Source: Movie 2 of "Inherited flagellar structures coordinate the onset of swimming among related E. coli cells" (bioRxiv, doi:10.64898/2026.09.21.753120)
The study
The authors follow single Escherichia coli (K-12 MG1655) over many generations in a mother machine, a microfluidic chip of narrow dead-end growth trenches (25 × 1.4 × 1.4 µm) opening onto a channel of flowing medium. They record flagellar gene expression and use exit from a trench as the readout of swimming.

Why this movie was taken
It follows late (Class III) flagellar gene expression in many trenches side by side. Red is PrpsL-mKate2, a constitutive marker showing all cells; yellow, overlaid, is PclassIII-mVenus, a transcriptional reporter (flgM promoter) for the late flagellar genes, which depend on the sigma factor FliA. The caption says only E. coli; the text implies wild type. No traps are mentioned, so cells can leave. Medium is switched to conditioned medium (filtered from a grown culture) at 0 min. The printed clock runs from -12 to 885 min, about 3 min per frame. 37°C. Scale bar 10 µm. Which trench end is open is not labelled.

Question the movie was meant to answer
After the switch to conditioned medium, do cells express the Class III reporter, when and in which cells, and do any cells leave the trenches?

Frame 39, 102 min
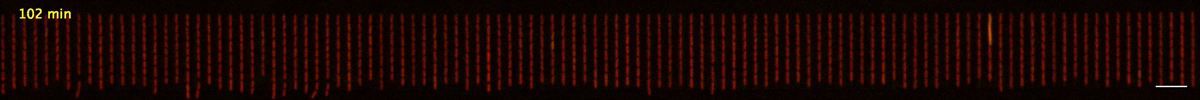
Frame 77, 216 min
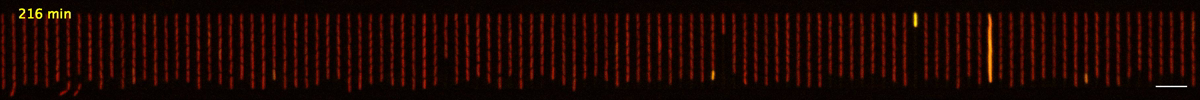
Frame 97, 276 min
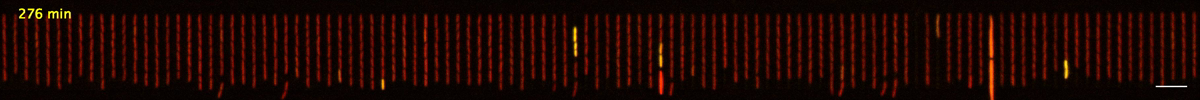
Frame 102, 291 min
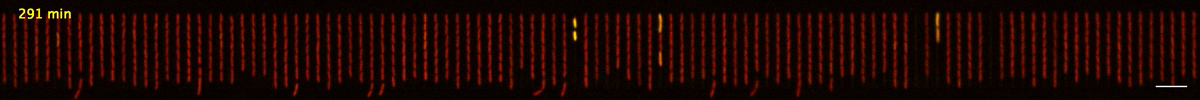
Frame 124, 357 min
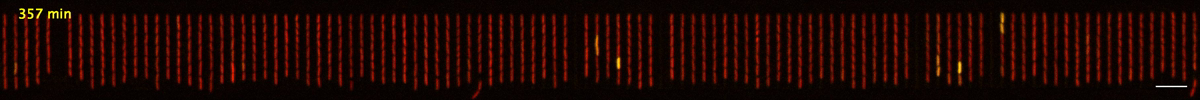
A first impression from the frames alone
Class III-positive cells that do not leave tend to become long without visible division. Several retained positive cells reach about 6-10 µm, against roughly 3 µm between septa in the dim population. The last survivor grows to 8-9 µm as one unbroken rod while its mVenus fades. This could mean that a division delay accompanies late flagellar expression, that long cells swim out poorly and so are selected by staying, or that a stressed state causes both. An effect of FlhD on E. coli division has been claimed and disputed in older work. Which comes first is the open question: the filament was long before it brightened, whereas the last survivor lengthened afterwards.

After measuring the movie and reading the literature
Swimming-gene cells that stay mostly keep dividing
In 7 of the 8 retained lineages that could be scored, bacteria with late swimming genes switched on divided at least once without leaving; a few very long cells are real, but they are a small minority of unknown cause, and bright glow makes other positive cells look longer than they are.

Do Escherichia coli that switch on late flagellar genes, but fail to leave the trench, stop dividing? As a tendency, no. A link confined to rare filaments is not excluded. The decisive tests, a motor mutant, wild-type traps at good resolution and a stress marker, could not be run.

Three long rods are real. The survivor at x=489 grows from about 3 to 9.7 um in the final 78 min with no constriction in unsaturated profiles. Its doubling time of about 50 min matches the dim cells' 48, so a division is missing, not growth. Its mVenus dims until about frame 294 and then rises again. The filament at x=990 was already about 10 um long at onset. The rod at x=596 reached 10.6 um while positive, but then left, so it is not a stayer. The other two named examples, x=500 and x=649, divide.

Of eight retained positive lineages I could score, seven divided at least once while positive or fading. Completed positive mother cycles took a median 48 min (12 cycles, 8 mothers) and dim ones 45 min (1768; P=0.28). Positives measure about 1 um longer at division, but brightening dim cells digitally gives as much and merges a quarter of them.

In Movie 9, delta-flgM cells held by traps with mKate2 in its own panel, the median cycle was 33 min in all four Class III bins (707 cycles). Movie 3, for Class II, gives 13 against 12 frames. Movie 4 is too coarse.

Several measurements run the other way. Completed cycles omit cells that never divide: with the survivor and the filament added, 2 of 14 positive cycles are very long, against 4 of 1768 dim. Movie 9 has 4/251 very long cycles in the brightest bin and 0/214 in the dimmest, about 12% greater division length in bright cells, and a filter that removed three filament trenches. Movie 3 has 5/523 against 4/1198. These come from few trenches, and missed septa in bright cells could add to them.

The paper plots division time by strain (Fig. 4F), shows one lineage dividing up to exit (Fig. S6B) and drops tracks of 13 um or more. I found no division analysis of retained positive cells, but Figs 1, 2, S3 and S5 were seen only as captions. PMC4183435 describes the FlhD-division claim as refuted, in line with the unchanged typical timing.

Seen: normal timing in most positive cells and a few true long rods. Untested: why those rods formed.

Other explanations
A. Late flagellar expression generally delays division: about 5%. For: survivor and x=596 lengthen after or during activation. Against: equal typical cycle times; the survivor's brighter earlier cycles were 48 min. A delay of a few minutes in wild type is not excluded.
B. Long cells swim out poorly and are retained for that: about 5%. For: none direct. Against: the 10.6 um rod leaves; most stayers are of normal length. Swimming out and being swept out cannot be told apart.
C. A minority state, such as stress or damage, links filamentation and reporter: about 35%; compatible with the best explanation. For: filament long at onset; long rods in Movie 2 mostly positive; long tails in Movies 9 and 3; high mKate2 in Movie 9 trenches 578, 606, 1002 (60-91). Against: the survivor grows at the normal rate; no stress marker; few independent trenches; missed divisions in bright cells can lengthen cycles.
D. Pure display artefact: rejected for x=489 (unsaturated) and for x=596 and 990 (continuous rods in checks, with partial saturation in 990); sufficient for the general length shift in Movie 2.

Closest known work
PMC4183435 (opened in part): ChIP-seq/RNA-seq of the FlhDC and FliA regulons; says reports of FlhD acting alone on cell division were directly refuted (citing Pruss & Matsumura 1996/1997 for, Siegele 2010 against). Same: whether flagellar regulators touch division; our unchanged typical cycle time agrees. Differs: genomics, no single-cell division timing. Left as new: only a per-cell null on timing and an unproved rare-filament association.
PMC10530849 (opened by term search): flhDC overexpression inhibits growth; no match to elongation, filament, division or morphology terms.
PMC7298715 (abstract only): swarming adaptations can include cell elongation. The Pruss and Siegele papers were not opened.

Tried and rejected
Tests not run: non-motile motor mutant (no such movie known to me here); wild-type traps at adequate resolution (Movie 4 too coarse); stress marker (none); matched cycles for mid-file cells (only closed-end mothers were timed); Movies 1, 5-8 and 10 not opened.
First segmentation gave 13 px positive against 9 px dim; not used because bright cells merge. First Movie 9 panel offset (151 px) locked onto a divider line; redone by septum correlation, offset 172, r=0.65. Clock text makes trenches at x<80 falsely positive, excluded. R-G unmixing fails where channels clip, so edge columns were used. Movie 3 lengths not used: 100/523 of the brightest reach 24 px or more against 4/1198, with hardly changed cycle time. Of the four dim cycles of 84 min or more, three end at 11-14 px and are probably missed divisions. No duplicate frames in Movies 2 or 9.

